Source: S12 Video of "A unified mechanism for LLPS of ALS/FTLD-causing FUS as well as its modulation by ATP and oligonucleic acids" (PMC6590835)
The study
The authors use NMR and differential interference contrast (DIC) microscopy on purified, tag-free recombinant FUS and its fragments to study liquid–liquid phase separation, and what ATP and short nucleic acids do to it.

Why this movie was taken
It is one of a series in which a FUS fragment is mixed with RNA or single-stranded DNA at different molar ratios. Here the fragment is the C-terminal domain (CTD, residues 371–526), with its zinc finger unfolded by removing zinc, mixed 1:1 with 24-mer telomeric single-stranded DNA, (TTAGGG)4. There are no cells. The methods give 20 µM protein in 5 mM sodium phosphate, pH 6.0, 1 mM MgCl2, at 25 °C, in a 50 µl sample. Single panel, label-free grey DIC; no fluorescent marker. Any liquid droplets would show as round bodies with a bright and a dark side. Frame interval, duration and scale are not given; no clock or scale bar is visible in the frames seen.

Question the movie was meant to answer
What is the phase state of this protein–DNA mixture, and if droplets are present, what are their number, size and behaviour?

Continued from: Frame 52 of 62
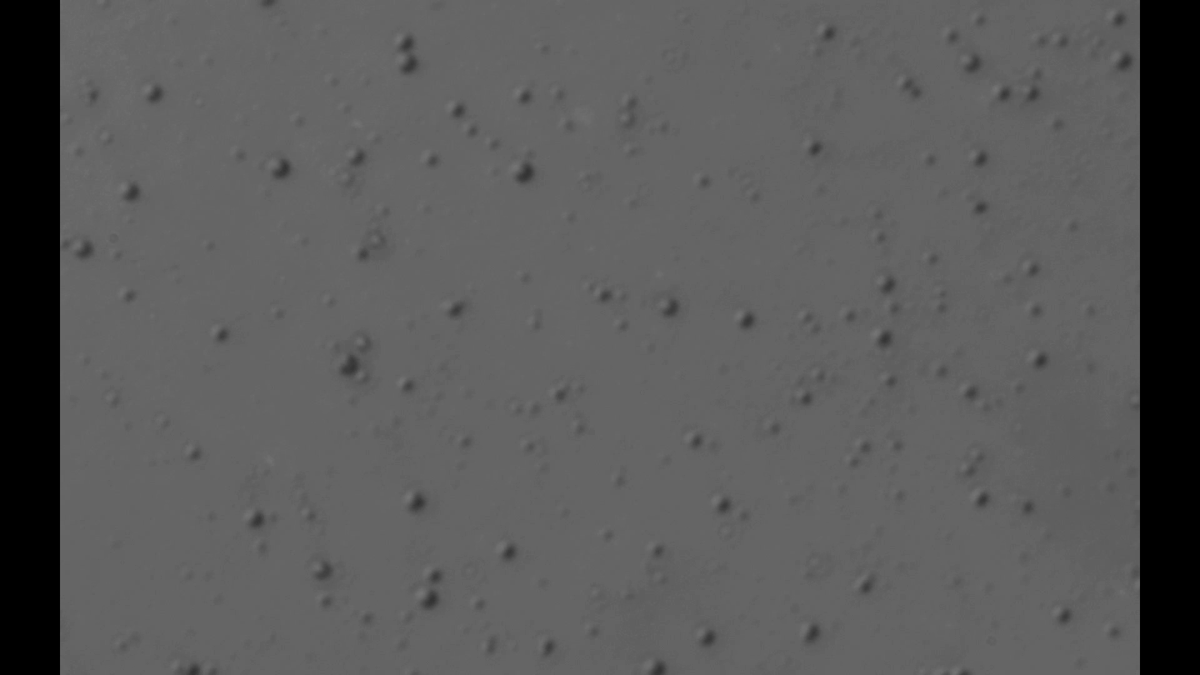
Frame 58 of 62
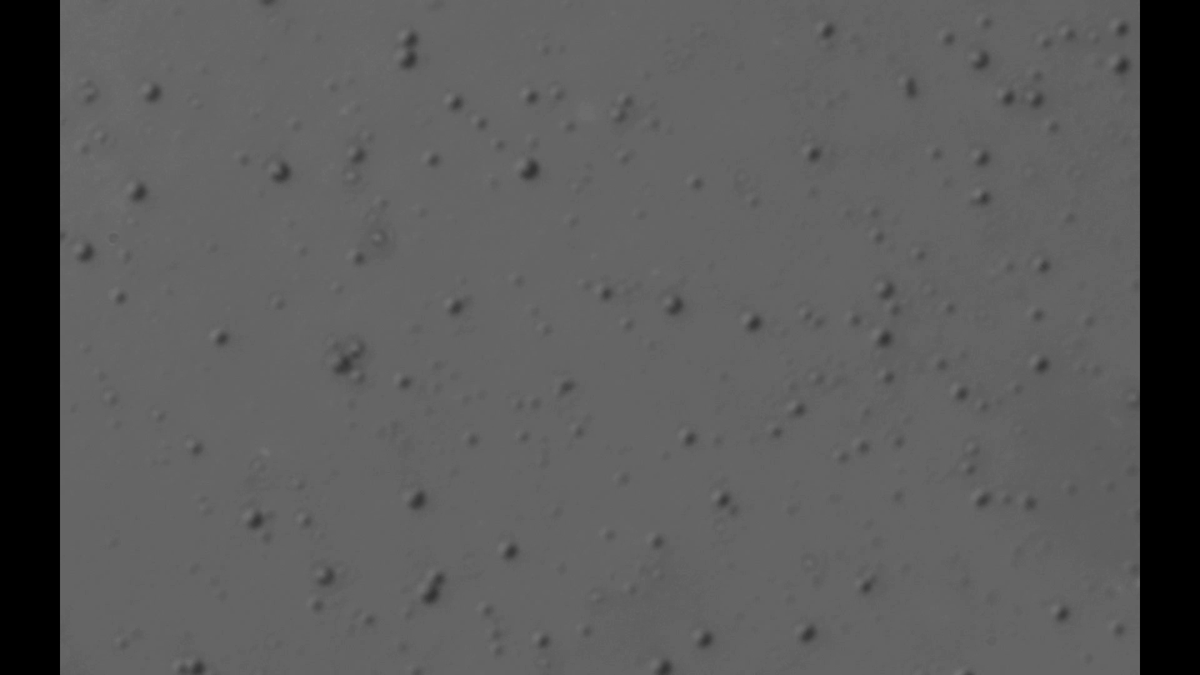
The CTD–DNA droplets keep diffusing and exchanging neighbours, and two recent fusion candidates reverse. In the lower of the right-hand pairs, the partner that had faded shows again beside its neighbour within a frame, and near the bottom right the lost lobe returns for a few frames before slipping from view. Both partners had therefore moved in depth rather than merged.

Several contacts tighten meanwhile. Left of centre, the ringed droplet moves back against the large one, making a compact cluster whose members remain distinguishable. The pair near the bottom closes into an elongated, two-lobed body, and right of mid-bottom a small droplet drifts up against its larger neighbour. The upper-left pair stays in contact, still unmerged.

The best new fusion candidate is a small oblique pair at the upper right, which draws into one compact body. Within a frame, however, that body is elongated along a different, nearly vertical axis. A merged drop should only grow rounder, so coalescence is possible but partners passing over one another fit better. In a tiny pair on the right, one partner fades gradually while the other persists, which suggests defocus.

Number and size still show no clear change, so whatever delays merging, the condensed phase persists as a dispersion with little net coarsening.

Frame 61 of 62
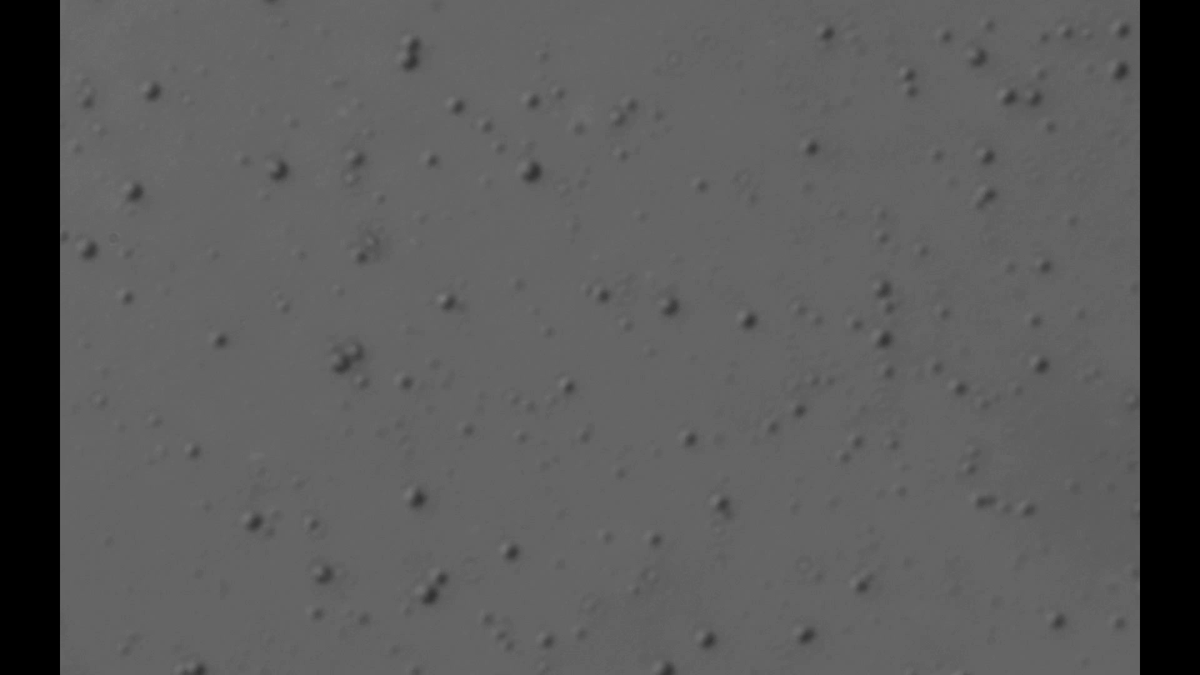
Brownian motion again undoes the leading fusion candidate: the small upper-right body I had read as possible coalescence becomes two-lobed within a frame or two and then resolves into two droplets, so its partners had only overlapped in depth or touched reversibly. The pair near the bottom likewise loosens from its two-lobed shape, and a small droplet beside the left-of-centre cluster edges away while the cluster's larger members remain distinguishable.

Other encounters tighten. The upper-left pair draws closer, still unmerged; right of mid-bottom, the small droplet tucks in beneath its larger neighbour; and a droplet on the right gains a small lobe, which may be a partner emerging from behind.

Near the movie's end, the 1:1 CTD–DNA mixture thus remains demixed as many small, mobile, mostly round droplets, with no clear change in number or size. Their roundness fits a liquid, and slow merging may reflect surface charge or film drainage, but lasting fusion remains unconfirmed.

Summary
The zinc-free FUS CTD and (TTAGGG)4 at 1:1 have demixed into a protein–DNA-rich phase dispersed in dilute solution. In other work the CTD alone does not phase separate; nucleic acid induces droplets, and then dissolves them, by binding its 25 arginines and 4 lysines at many points [PMC11346406], so multivalent bridging by the DNA probably holds this phase together. At frame 1 about 140 clear bodies, roughly 250 with faint ones, are already present, so the movie misses their formation. Through frame 61 Brownian motion moves them, faint ones about 1.5 times farther than the strongest, with weak, variable drift. Neighbours touch, turn about one another and part: the upper-left pair stays close through frames 1–25, opens a gap by 35, touches again by 46 and is still two bodies at 61. Apparent fusions near frames 7, 19, 31, 40, 47, 52 and 58 nearly all reversed later. A few, such as the large left-of-centre droplet near frame 52, stay undecided. Frame interval is unknown, so rates cannot be given.

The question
Partly answered. Phase separation is clear: the field holds dispersed, mobile, mostly round droplets, a few larger ones among many small. The number of clear droplets is the same in the first and last ten frames (about 139 each) and their spread of contrast is unchanged, so there is no visible dissolution or net coarsening, and no connected gel forms. With no scale bar, size cannot be stated. Their behaviour is diffusion with repeated, often reversible encounters, best shown by the upper-left pair in frames 19, 35, 46 and 61. Roundness fits a liquid, but without confirmed fusion and relaxation fluidity is unproven here. In the paper's version with the unstructured DNA T24 (S13 Video), by contrast, a droplet runs into a flattened neighbour and the joint outline smooths within a few frames, so a related CTD–DNA phase can flow. One ratio cannot show whether excess DNA would dissolve these droplets.

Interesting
First, contact rarely, if ever, produced lasting fusion. Surface charge, a slowly draining film or a viscous network could delay merging; condensate surfaces are known to affect stability against coalescence [PMC11053090]. The folded G-quadruplex form reported for this DNA [PMC11346406] might matter too, but that is a guess. I am fairly sure merging is rare, but unsure how often partners truly touched. Confocal stacks, optical-tweezer fusion, salt or ratio titration with zeta potential, and FRAP would separate these explanations.

Second, the upper-left pair may have been weakly and reversibly stuck. In frames 13–25 its axis swings by up to 45 degrees while its spacing stays nearly constant, with steps along the axis about a quarter of those across it. That favours real contact over chance overlap in depth, though slow drainage of liquid between close droplets could do the same. The large and ringed droplets left of centre are weaker evidence, since their spacing varies almost twofold. My confidence is moderate for the first pair only. Three-dimensional tracking against simulated Brownian pairs would test it.

Third, three droplets, one large, hardly move at all, wandering several times less than others of similar contrast. Size cannot explain that, so they are probably stuck to the glass; I am fairly sure. The slower motion of larger droplets in general may be size alone. Repeating this on passivated and bare glass would tell.

